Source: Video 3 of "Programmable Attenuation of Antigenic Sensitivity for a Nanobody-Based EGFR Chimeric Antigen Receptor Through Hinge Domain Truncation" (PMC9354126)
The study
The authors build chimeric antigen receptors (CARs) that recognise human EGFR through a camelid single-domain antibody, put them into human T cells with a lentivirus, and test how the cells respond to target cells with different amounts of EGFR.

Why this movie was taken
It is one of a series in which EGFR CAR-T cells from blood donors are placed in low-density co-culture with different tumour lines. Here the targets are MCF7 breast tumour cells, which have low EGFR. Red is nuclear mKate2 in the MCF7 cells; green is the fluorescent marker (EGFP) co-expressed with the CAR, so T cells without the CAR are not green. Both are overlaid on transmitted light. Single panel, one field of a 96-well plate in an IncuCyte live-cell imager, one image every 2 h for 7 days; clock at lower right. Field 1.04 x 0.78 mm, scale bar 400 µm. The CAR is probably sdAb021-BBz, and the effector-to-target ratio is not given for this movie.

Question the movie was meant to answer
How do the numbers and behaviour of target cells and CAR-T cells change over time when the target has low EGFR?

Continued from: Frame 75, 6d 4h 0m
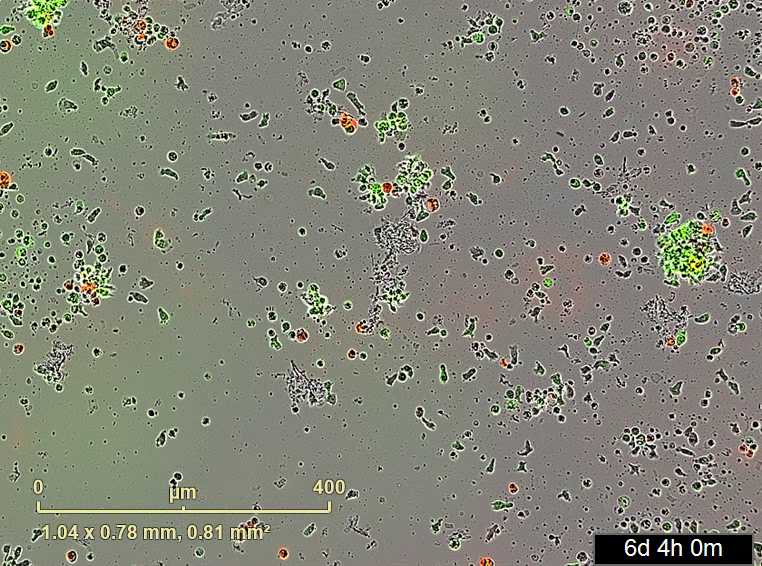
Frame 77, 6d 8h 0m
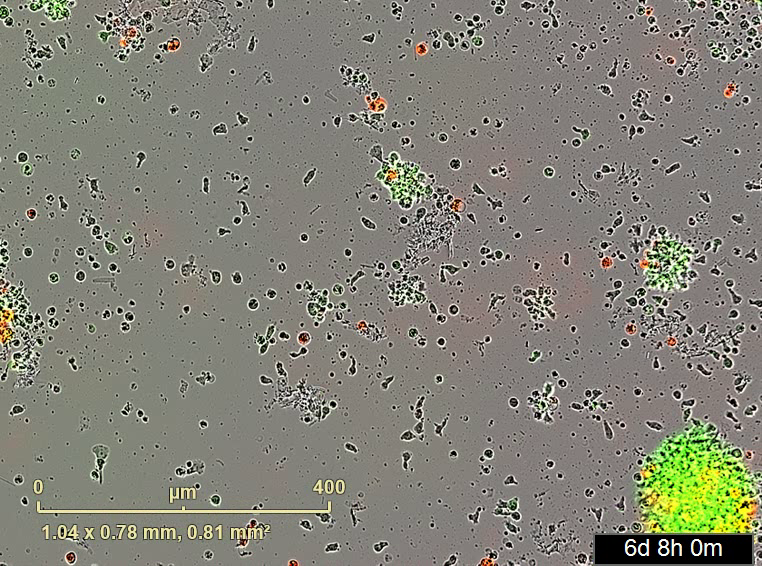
The CAR-T and tumour cells remain divided between large drifting aggregates and scattered single cells. An EGFP-rich mass about 160 µm wide rises into view at lower right by 6d 8h, probably the one that slid out at 6d 4h, supporting export over loss. Its smoother outline fits adhesion and contraction rounding off the earlier fusion; mKate2 patches persist inside and at its rim.

The central rosettes are replaced by one compact cluster with mKate2 inside by 6d 6h, probably by fusion. On the right, a second EGFP-rich cluster presses against the lone mKate2-positive cell on the debris mat at 6d 6h. By 6d 8h that cluster and the cell's former EGFP-positive partner are gone, yet the cell stays in place with mKate2. It never grew or moved all week and probably leaked mKate2 around 3d, so this is as likely contact with a corpse as survival of a sparse-EGFR target.

Weaker EGFP in the other T cells probably reflects display scaling against the bright mass, not CAR loss.

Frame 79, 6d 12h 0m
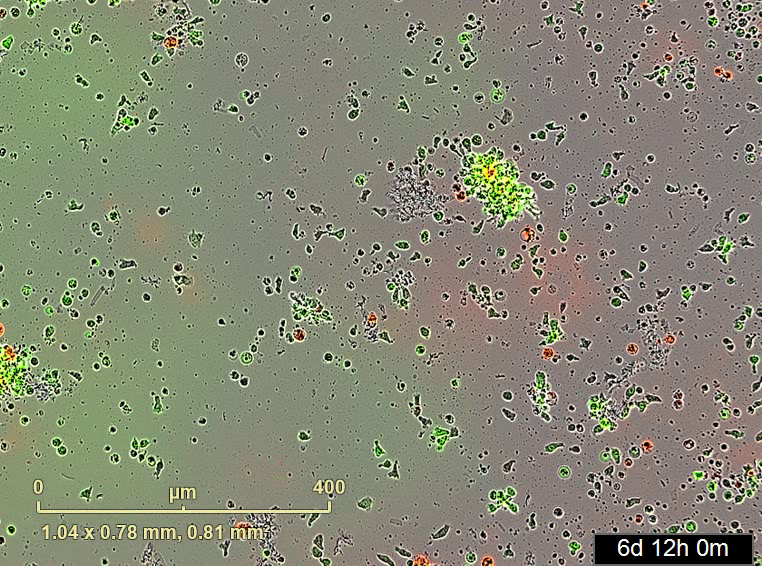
The CAR-T and tumour aggregates keep fusing, and this time the partners are seen just before. The central EGFP-rich cluster and the one from the right lie near each other at 6d 10h, each with mKate2-positive material; by 6d 12h a single two-lobed mass stands there, about one and a half times as long as either. Joining by adhesion explains this better than division, and the uneven outline suggests contraction has not yet rounded it.

The large mass is still present at 6d 10h but gone by 6d 12h. Round T cells and a few mKate2-positive cells occupy its former place, perhaps left behind or previously hidden, so export is likelier than disintegration.

With it gone, single T cells and rosettes show clear EGFP, supporting display scaling over CAR loss. Some cells I called EGFP-poor earlier were therefore probably CAR-positive. Several exposed, rounded mKate2-positive cells remain, so clearance is incomplete unless they are all remnants, as the unmoving one on the right-hand debris mat may be.

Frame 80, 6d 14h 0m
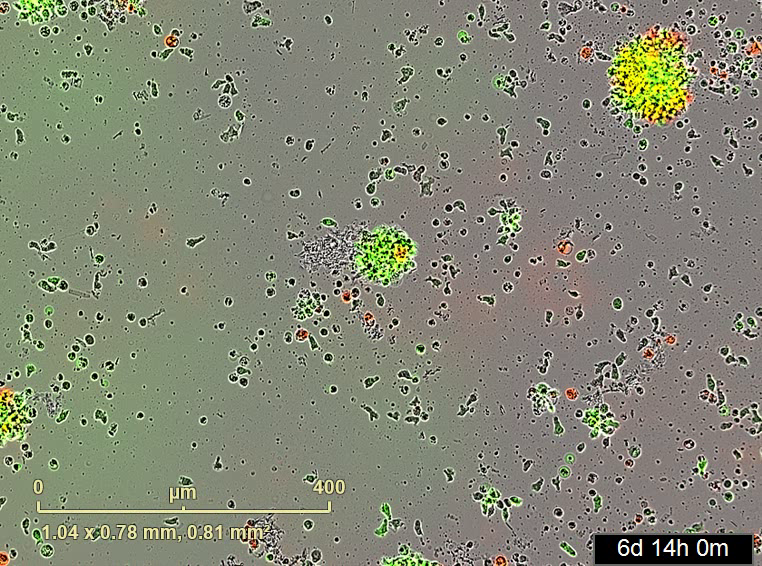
The newly joined T cell–tumour mass finishes rounding up. Its two lobes are replaced by one seamless ball about 85 µm across, with mKate2 confined to an off-centre patch. Adhesion and actomyosin contraction probably drive this, suggesting that a union can round within about 2 h. The ball has moved over 150 µm and its debris neighbour over 100 µm the same way, while nearby rosettes stayed put, so local drift probably carried both.

A larger aggregate, about 120 by 140 µm, appears at upper right with mKate2 through much of it. It holds roughly half the volume of the mass that left at lower right and is richer in mKate2, so it is more likely a different aggregate than that mass returned. Single T cells look dimmer in EGFP again, as display scaling predicts.

One rounded tumour cell has its mKate2 pressed into a crescent around a pale bulge, as a similar, probably identical, cell did 2 h earlier. Vacuolation or blebbing injury would fit, but death is unproven. Other exposed mKate2-positive cells persist.

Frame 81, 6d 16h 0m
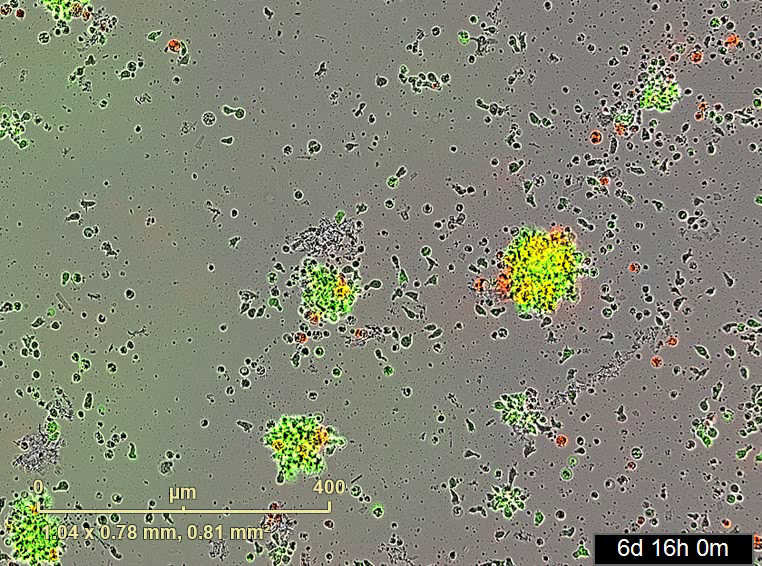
The T cell–tumour aggregates drift through the field and probably gather small T-cell clusters on their way, which grows them faster than division. The central ball has shifted about 90 µm onto the site of a T-cell rosette, and the rosette is no longer distinct. Its smooth rim is now uneven, with T cells and mKate2-positive material at the margin, as expected if adhesion has added cells that contraction has not yet drawn in.

The mKate2-rich aggregate is probably the one from the upper right, about 300 µm away, given its similar size and mixture. It now covers the sites of a rosette and of the tumour cell with the pale bulge. A cell with the same pale bulge, beside a similar scrap of debris, now sits at the aggregate's edge, so it was probably pushed along by the mass rather than lost. Below it, two rosettes have given way to one larger cluster, probably by merging. A further EGFP-rich aggregate with mKate2 patches appears in the lower centre, too large to be local division.

mKate2-positive cells remain exposed at upper right and on the right-hand debris mat, so clearance is still incomplete.

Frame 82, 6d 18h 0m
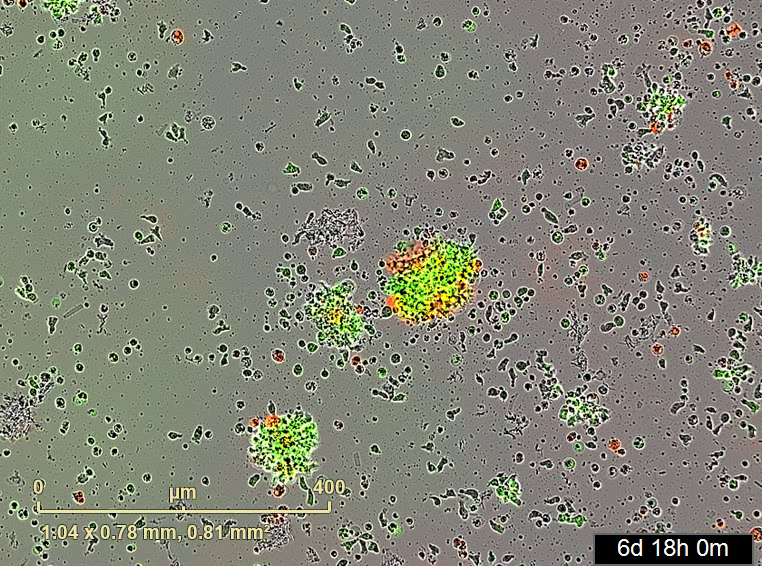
The T cell–tumour aggregates draw close to one another without yet fusing. The mKate2-rich mass moves about 150 µm and stops some 30 µm from the central ball, with T cells and a small mKate2-positive cell lying in the gap. It is only slightly wider, but its previously widespread mKate2 now lies mainly along opposite margins with an EGFP-rich band between. That reversible-looking shift suggests rolling or internal rearrangement, not tumour-cell loss. Several round T cells, some EGFP-positive, occupy or fringe its former site, perhaps left behind.

The central ball has become looser and more lobed, as if cells it gathered have not been pulled in by contraction. The lower aggregate has instead rounded up, with its mKate2 patch on a different side.

A rosette and a neighbouring mKate2-positive cell shift together by about 80 µm while the rosette below barely moves, again favouring local drift over chemotaxis. Two exposed tumour cells at right remain nearly in place with mKate2, so clearance stays incomplete.

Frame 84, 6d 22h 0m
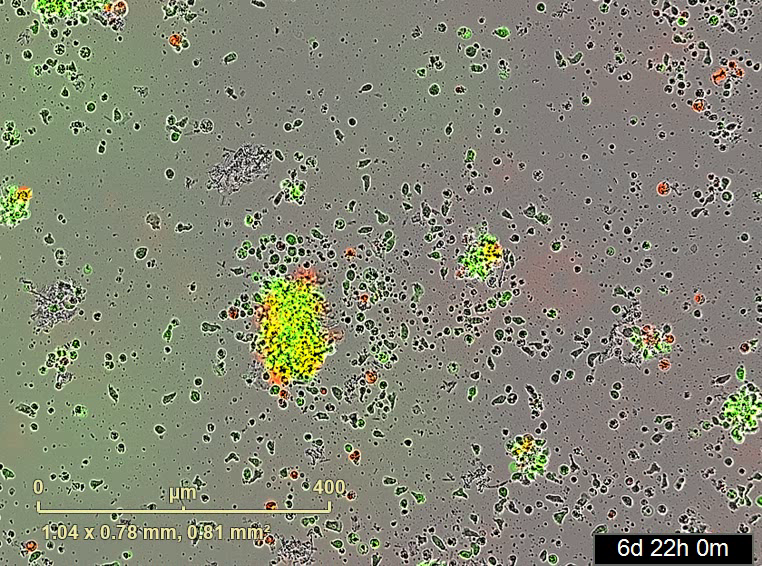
The T cell–tumour masses that stopped short of each other have now probably fused. By 6d 20h one uneven, lobed mass stands at the central ball's site, roughly matching the pair's combined volume, so adhesion explains it without division. By 6d 22h it is smooth-sided but oblong, about 95 by 150 µm, with mKate2-positive material at both ends. Contraction may have tightened it, or rolling exposed a longer axis; either way, larger unions do not always become round within 2 h, as I inferred from the smaller ball. Many single T cells lie around it, perhaps shed or left behind.

At lower right, an exposed tumour cell abuts an EGFP-positive rosette at 6d 20h, and by 6d 22h a similar-sized cluster contains mKate2, suggesting capture. EGFP-positive cells also cluster around mKate2-positive material on the right-hand debris mat.

The lower aggregate moves downward, then disappears, probably exported. Other exposed tumour cells keep mKate2, so low-EGFR targets are still not cleared near day 7.

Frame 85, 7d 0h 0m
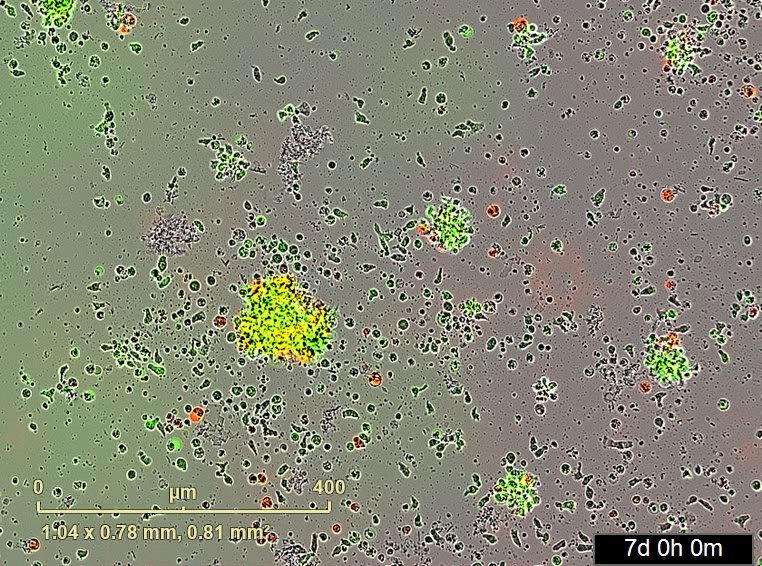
The CAR-T cells end the week still drawing tumour cells into adhesive masses. The large oblong mass hardly moves, but is now about 130 by 125 µm with a similar projected area. Gradual rounding after fusion fits, probably through actomyosin contraction, though rolling could also change its outline. The mKate2-positive cells that fringed its ends are no longer distinct, while mKate2 remains at its rim and within it, so they were probably drawn in or hidden.

At right, an EGFP-rich cluster leaves the edge as one containing mKate2 appears beside the debris mat, where loose tumour cells sat; the two probably joined. That mat has itself shifted by some 45 µm, so drift could have helped.

Several exposed tumour cells keep mKate2 at nearly the same places, but none are spread. The week's rise in EGFP-positive T cells supports expansion against low-EGFR targets, although traffic prevents exact counting. Tumour outgrowth is not apparent. In the companion movies, Raji lymphoma cells grow into large mKate2-positive colonies with few EGFP-positive cells over the same week, while SKOV3 cells are almost cleared, so MCF7 falls between them. This supports target-dependent restraint, but the lines differ in more than EGFR and no MCF7 culture without CAR is shown.

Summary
CAR-T cells bind EGFR on MCF7 cells through the sdAb. Receptor signalling should then drive killing, cytokine release and division. At 0d 0h tumour cells lay in small rounded clumps among scattered, mostly EGFP-poor T cells. Over the first day some clumps spread and mKate2 area grew by about 40–50%, then levelled off; EGFP-positive T cells became larger and began to cluster, including against tumour cells. From 1d 14h, mKate2-filled balloons appeared beside contacted clumps, as expected of lytic swelling. By 1d 20h T cells covered much of the largest island as its margin withdrew. The last spread island rounded up between 3d 0h and 3d 4h, after an EGFP-positive cell had sat on it since 2d 18h, and tumour cells did not visibly re-spread.

From about 3d, T cells and tumour cells formed weakly anchored aggregates that drifted, probably fused and rounded up, presumably through adhesion and actomyosin contraction. The main ball widened from about 102 µm at 3d 22h to 125 µm at 5d 8h, largely without visible mergers; a probable fusion product reached about 140 µm at 5d 18h. Single T cells and rosettes became abundant from about 4d 14h. At 7d 0h mKate2 remained in aggregates and in exposed round cells.

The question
The movie answers mostly. CAR-T cells clearly increased: separate EGFP-positive objects rose from about 10 at 0d 0h to about 130 at 6d 12h and 160 at 7d 0h, besides the large aggregates. Division is the likely main source, but drift, fusion and display scaling prevent exact counting. Their behaviour shifted from dispersed to clustered on targets. MCF7 cells briefly spread and grew, then detached and rounded. mKate2 area free of EGFP fell about fourfold between the second day and 5d 8h, but exposed cells were not eliminated (5d 18h, 7d 0h). Killing, burial and export cannot be fully separated.

The companion movies give context. With Raji lymphoma cells, which as B cells should lack EGFR, mKate2 area rose about tenfold while EGFP-positive cells stayed few; with SKOV3 cells the targets were almost cleared. MCF7 falls between, so low EGFR seems enough for expansion and restraint but not rapid clearance. These lines differ in more than EGFR, and MCF7 without CAR-T cells, or with untransduced ones, is not shown. Early EGFP-positive clustering also occurs with Raji, so that part need not depend on EGFR.

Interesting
First, mKate2-filled balloons appear beside contacted clumps (1d 14h, 1d 18h, 2d 0h) and vanish within hours. They recur in the SKOV3 movie and were not found with Raji, so lytic death of CAR-contacted cells is the likely cause, though focus could mimic some. Confidence is moderate. Test with a membrane-integrity dye and imaging every few minutes.

Second, one round mKate2-positive cell on the right-hand debris mat kept the same place from 0d 2h almost to the end, never spread or divided, shed an mKate2 halo around 3d 0h, and was later touched by T cells (6d 0h to 6d 4h) without further change. It is probably a remnant, so persistent mKate2 overstates survival here. Confidence is moderate. Test with caspase and viability dyes and EGFR staining.

Third, fused aggregates keep mKate2 in off-centre patches (5d 18h, 6d 14h). Differential adhesion might separate tumour cells from T cells, or T cells may fail to penetrate. Confidence is moderate for patchiness, low for mechanism. Test with confocal or light-sheet imaging, viability dyes and LFA-1 or E-cadherin blockade.

